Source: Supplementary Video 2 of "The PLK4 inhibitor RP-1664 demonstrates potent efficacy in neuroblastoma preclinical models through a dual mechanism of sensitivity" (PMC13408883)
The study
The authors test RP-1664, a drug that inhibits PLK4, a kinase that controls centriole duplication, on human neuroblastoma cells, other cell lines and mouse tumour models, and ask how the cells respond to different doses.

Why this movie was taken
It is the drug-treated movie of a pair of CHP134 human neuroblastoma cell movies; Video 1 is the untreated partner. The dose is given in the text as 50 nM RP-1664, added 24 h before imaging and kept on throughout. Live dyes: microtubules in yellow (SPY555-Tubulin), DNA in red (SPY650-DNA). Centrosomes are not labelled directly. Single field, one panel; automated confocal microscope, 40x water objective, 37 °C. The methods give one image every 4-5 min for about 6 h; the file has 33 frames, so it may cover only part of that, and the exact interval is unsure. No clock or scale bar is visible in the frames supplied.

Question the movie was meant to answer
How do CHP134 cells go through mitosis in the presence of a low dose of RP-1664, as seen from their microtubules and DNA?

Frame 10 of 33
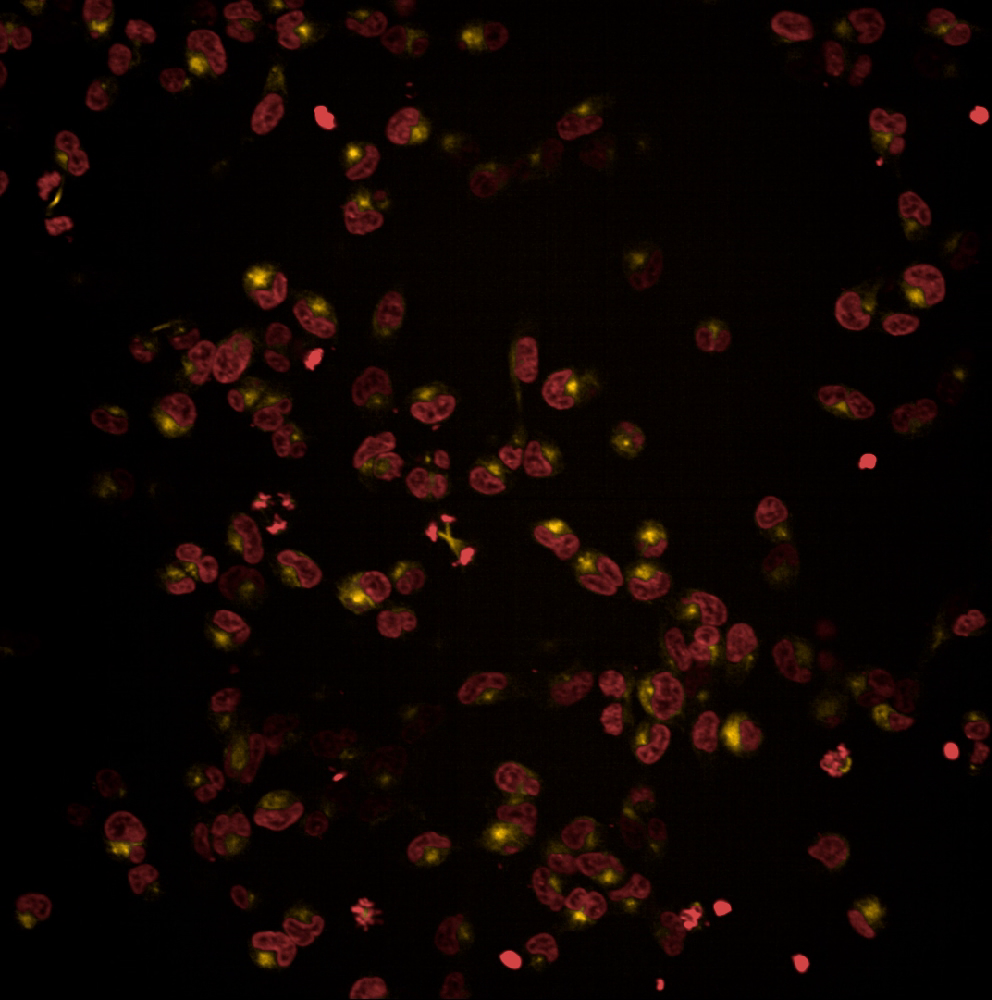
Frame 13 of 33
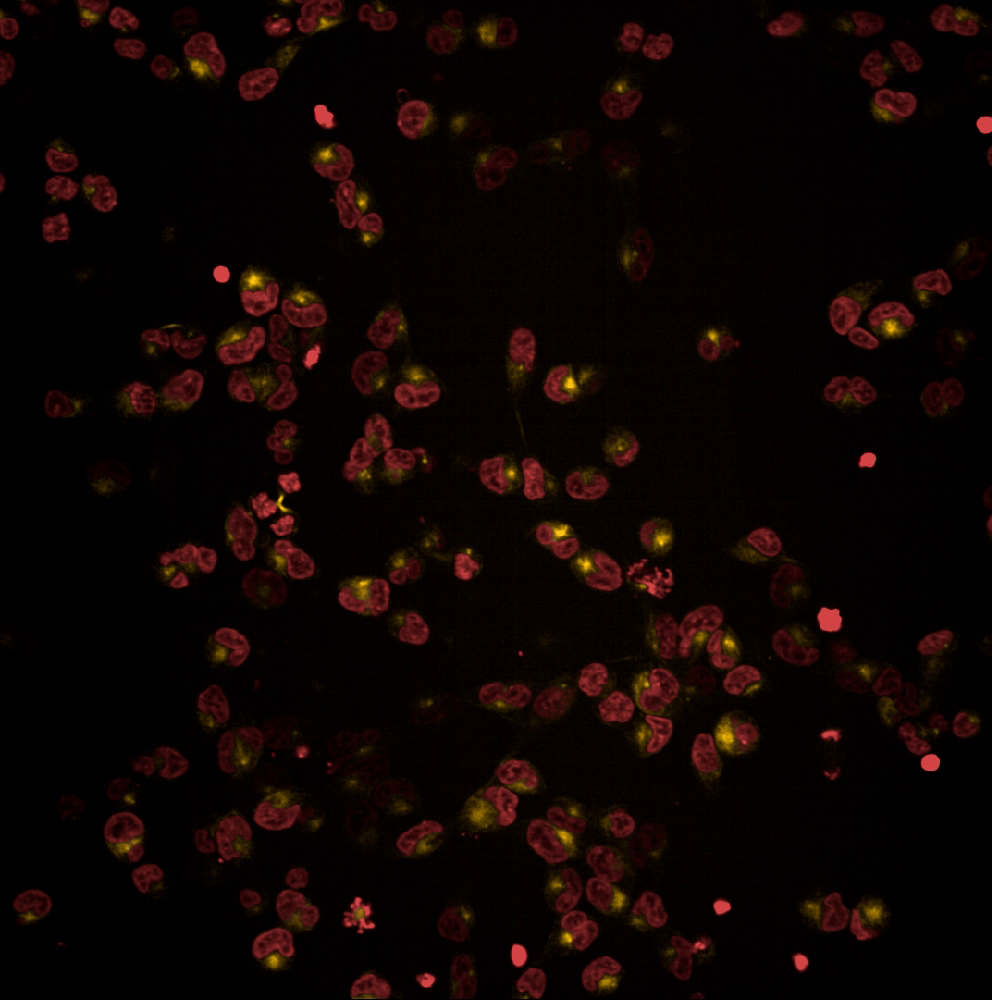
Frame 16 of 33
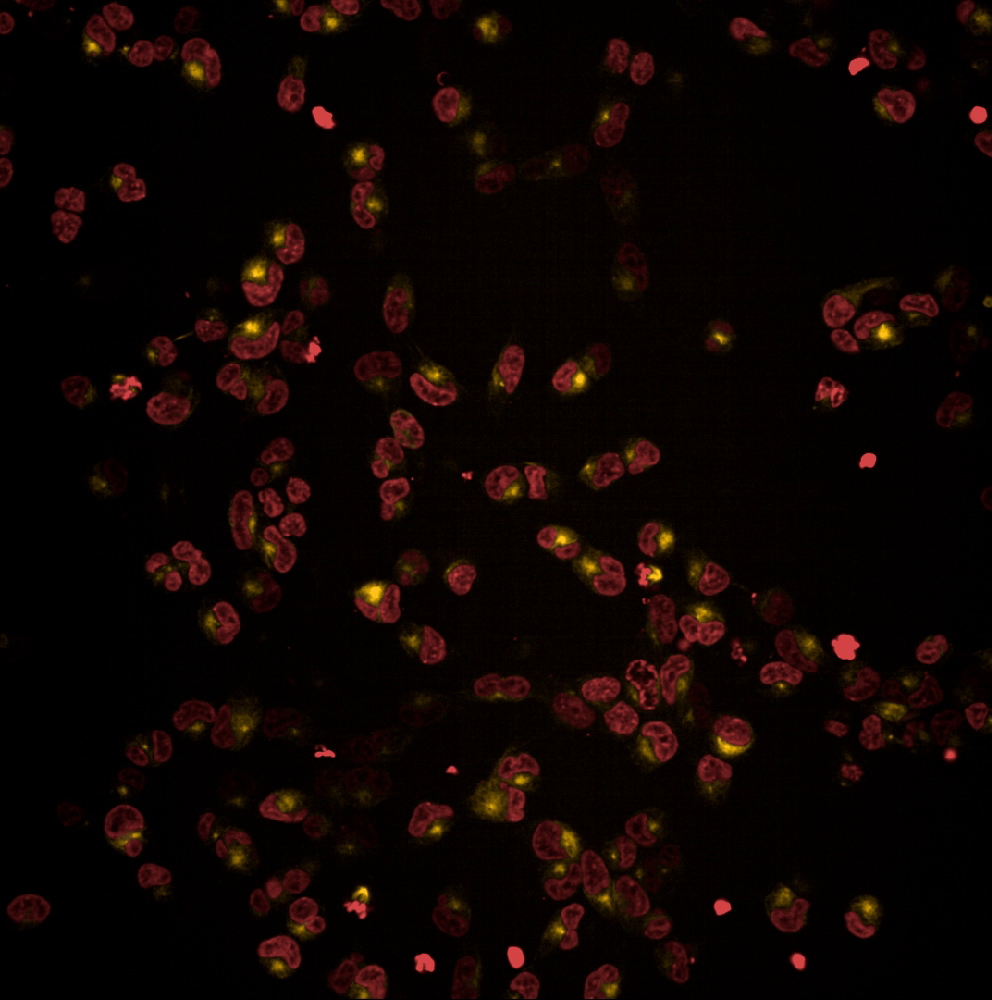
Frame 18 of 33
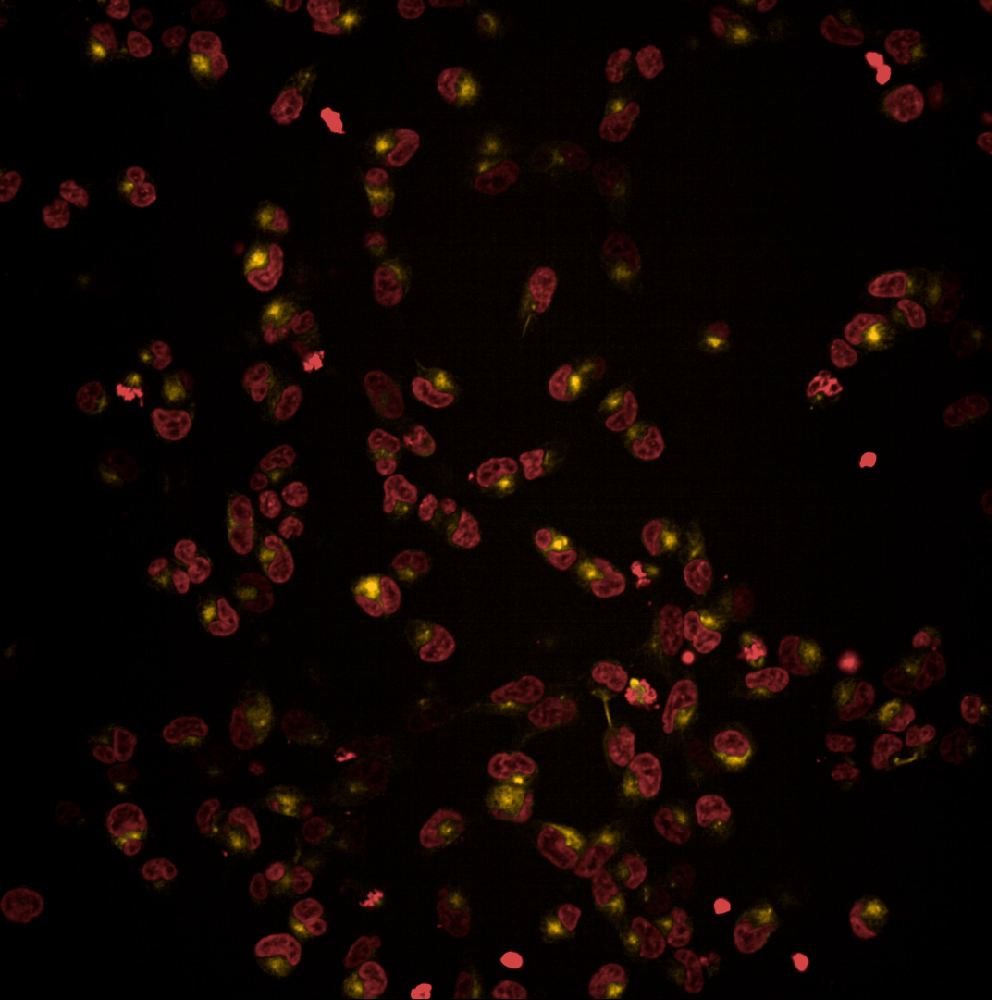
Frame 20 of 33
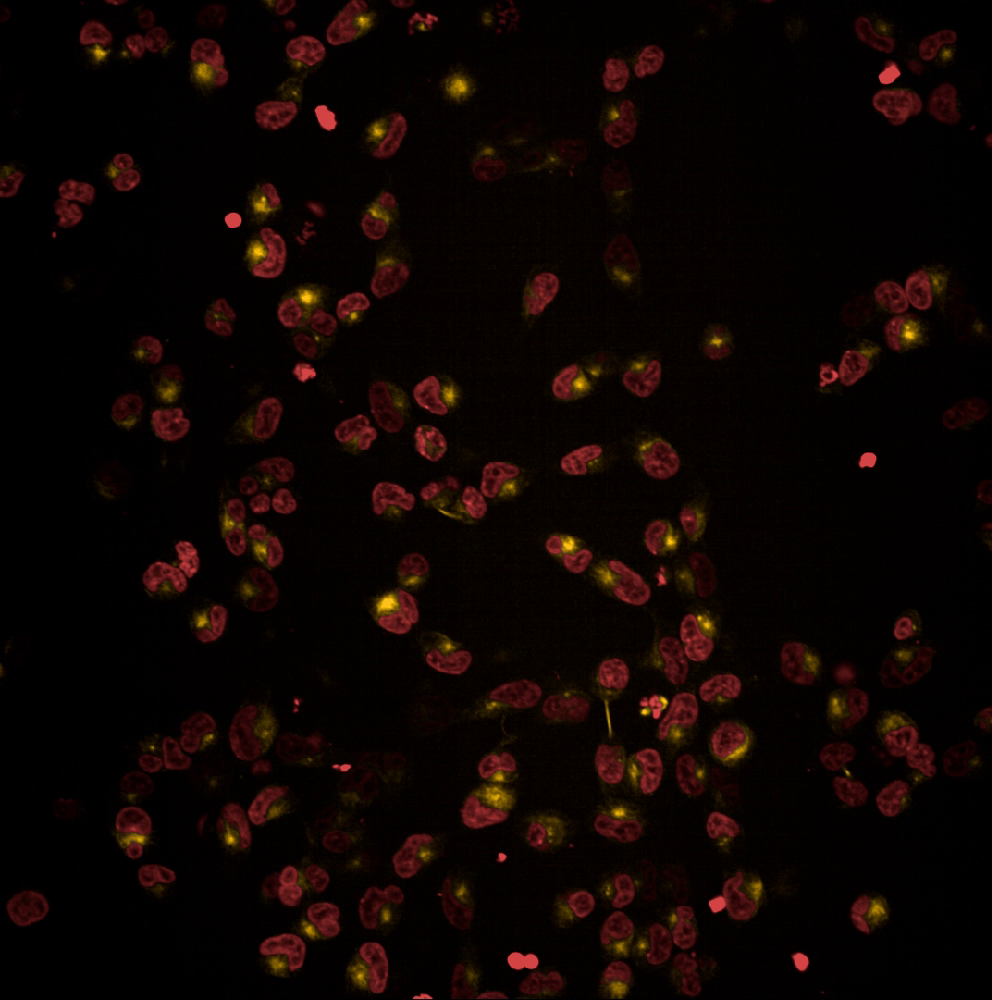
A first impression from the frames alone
Three-way chromosome separation may have ended in a two-way cytokinesis. Seen: three unequal DNA masses are joined by a Y-shaped microtubule bundle at frame 10. At frames 19-20 only one curved bundle is visible, running between one larger nucleus and a group of small nuclei or lobes. Inference: one arm of the Y may have been lost as its furrow failed or regressed, putting two chromosome sets in one daughter while the remaining bridge joins two cells. Such a cell would be binucleate and probably keep extra centrosomes, which could feed another multipolar mitosis. The third bridge could instead be out of plane, and the masses were lost from focus around frames 14-17, so their identity is not certain.

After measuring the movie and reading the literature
Three-way division that may end as two cells
A drug-treated neuroblastoma cell pulled its chromosomes to three places but then looks as if it made only two cells, one holding two small nuclei, an outcome already described for other cells with too many spindle poles.

The tests that would settle this, a membrane label and a furrow or midbody marker in three dimensions, cannot be run on this movie. What follows rests on DNA and microtubules in one optical section.

Low doses of PLK4 inhibitor give cells extra centrosomes, and many neuroblastoma cells then pull their chromosomes three ways. Does that always make three cells?

The three-way segregation is real. Three DNA masses separate at frame 9 and a three-armed microtubule bundle joins them at frame 10. Within one or two frames the Y has become one curved bundle towards the largest mass, and two microtubule spots beside the small masses come together. The small masses are dim or missing at frames 13-16, a genuine gap in the track. From frame 17 two small nuclei sit beside the large one, a single bright bundle is seen at frames 19-20, and in 7 of 7 frames from 21 to 27 there are two microtubule foci, one by the small nuclei and one by the large nucleus.

The best reading is partial cytokinesis, at about 0.6. Of three tripolar anaphases that I could follow, two look two-celled: this one and one treated RPE1 cell. The third, a neighbour in the same field, shows three separate nuclei. Several results weigh against certainty. The neighbour's Y also lost an arm at frames 13-14, so arm loss alone is not proof. A measurement of signal between the masses did not show a single arm at frame 19, nor in the RPE1 cell. No three-way anaphase was noticed in overview sheets of the untreated CHP134 movie or the other treated RPE1 movie.

Shared cytoplasm is inferred. Whether a furrow regressed or never formed, whether this daughter keeps extra centrosomes, whether it divides multipolarly again, and whether the drug affects cytokinesis are all untested.

The paper reports multipolar segregation and scores it at anaphase or telophase. Fig. 5A uses the neighbour for CHP134, and its RPE1 row shows the Y-to-bridge change without comment. No statement about daughter number was found in the text or supplements searched.

The outcome is known. In chrysotile-treated cells two of three daughters of a tripolar mitosis fuse, or multipolar cells end as two daughters with one midbody, and the fused cell divides multipolarly again. A review says incomplete cytokinesis gives fewer daughters than poles, and tripolar mitosis with cytokinesis failure is reported in MCF10A.

Only the setting is new, in one CHP134 cell. It is a caution that multipolar anaphase need not mean three daughters; three cells give no rate.

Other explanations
1) Three daughters with the third bridge and centrosome out of plane or cut early: for, one optical section, focus loss at frames 13-16, and the neighbour's arm loss with three nuclei; against, persistent pairing around one focus. About 0.27. 2) Small nuclei at frames 17+ come from another cell: for, the gap; against, a small nucleus still seen at frames 14-15 beside the large one, and the bundle at 19-20 links both sides. About 0.09. 3) Bipolar division with a lobed or micronucleated daughter: for, unequal close masses; against, three masses and a three-armed bundle at frames 9-10. About 0.04. 4) Drift or spliced frames: excluded within the interval.

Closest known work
Nearest: PMC3071733 (opened), chrysotile-treated cells with GFP-tubulin: two of three daughters of a tripolar mitosis fuse during cytokinesis, or multipolar cells end as two daughters linked by one midbody; the fused daughter has more than one centrosome and divides multipolarly again. Same sequence and proposed consequence; differs in cause and cell type, and the next mitosis was reported there. PMC10413984 (opened): review, incomplete cytokinesis in multipolar divisions gives fewer daughters than poles; differs in being about tetraploid cells. PMC13325660 (opened): spontaneous tripolar mitosis with cytokinesis failure and polyploid progeny in MCF10A. PMC6721694 (opened): heat stress, cytokinesis failure and fusion before multipolar division; less close. PMC4891019 and PMC2719800 seen as abstracts only. What is left as new: only the setting, one CHP134 cell on a low dose of a PLK4 inhibitor.

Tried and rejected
Strip measurement of microtubule signal between masses: suggestive at frame 11, not confirming at frame 19 or in RPE1; reported as non-supporting. Integrated DNA signal as ploidy: rejected because of focus changes. Upper-left dividing cell proved bipolar. Other regions viewed gave no further tripolar anaphase whose outcome I could follow; this was not an exhaustive census. A search for an older trisomy and incomplete-cytokinesis paper recalled from memory did not find it.

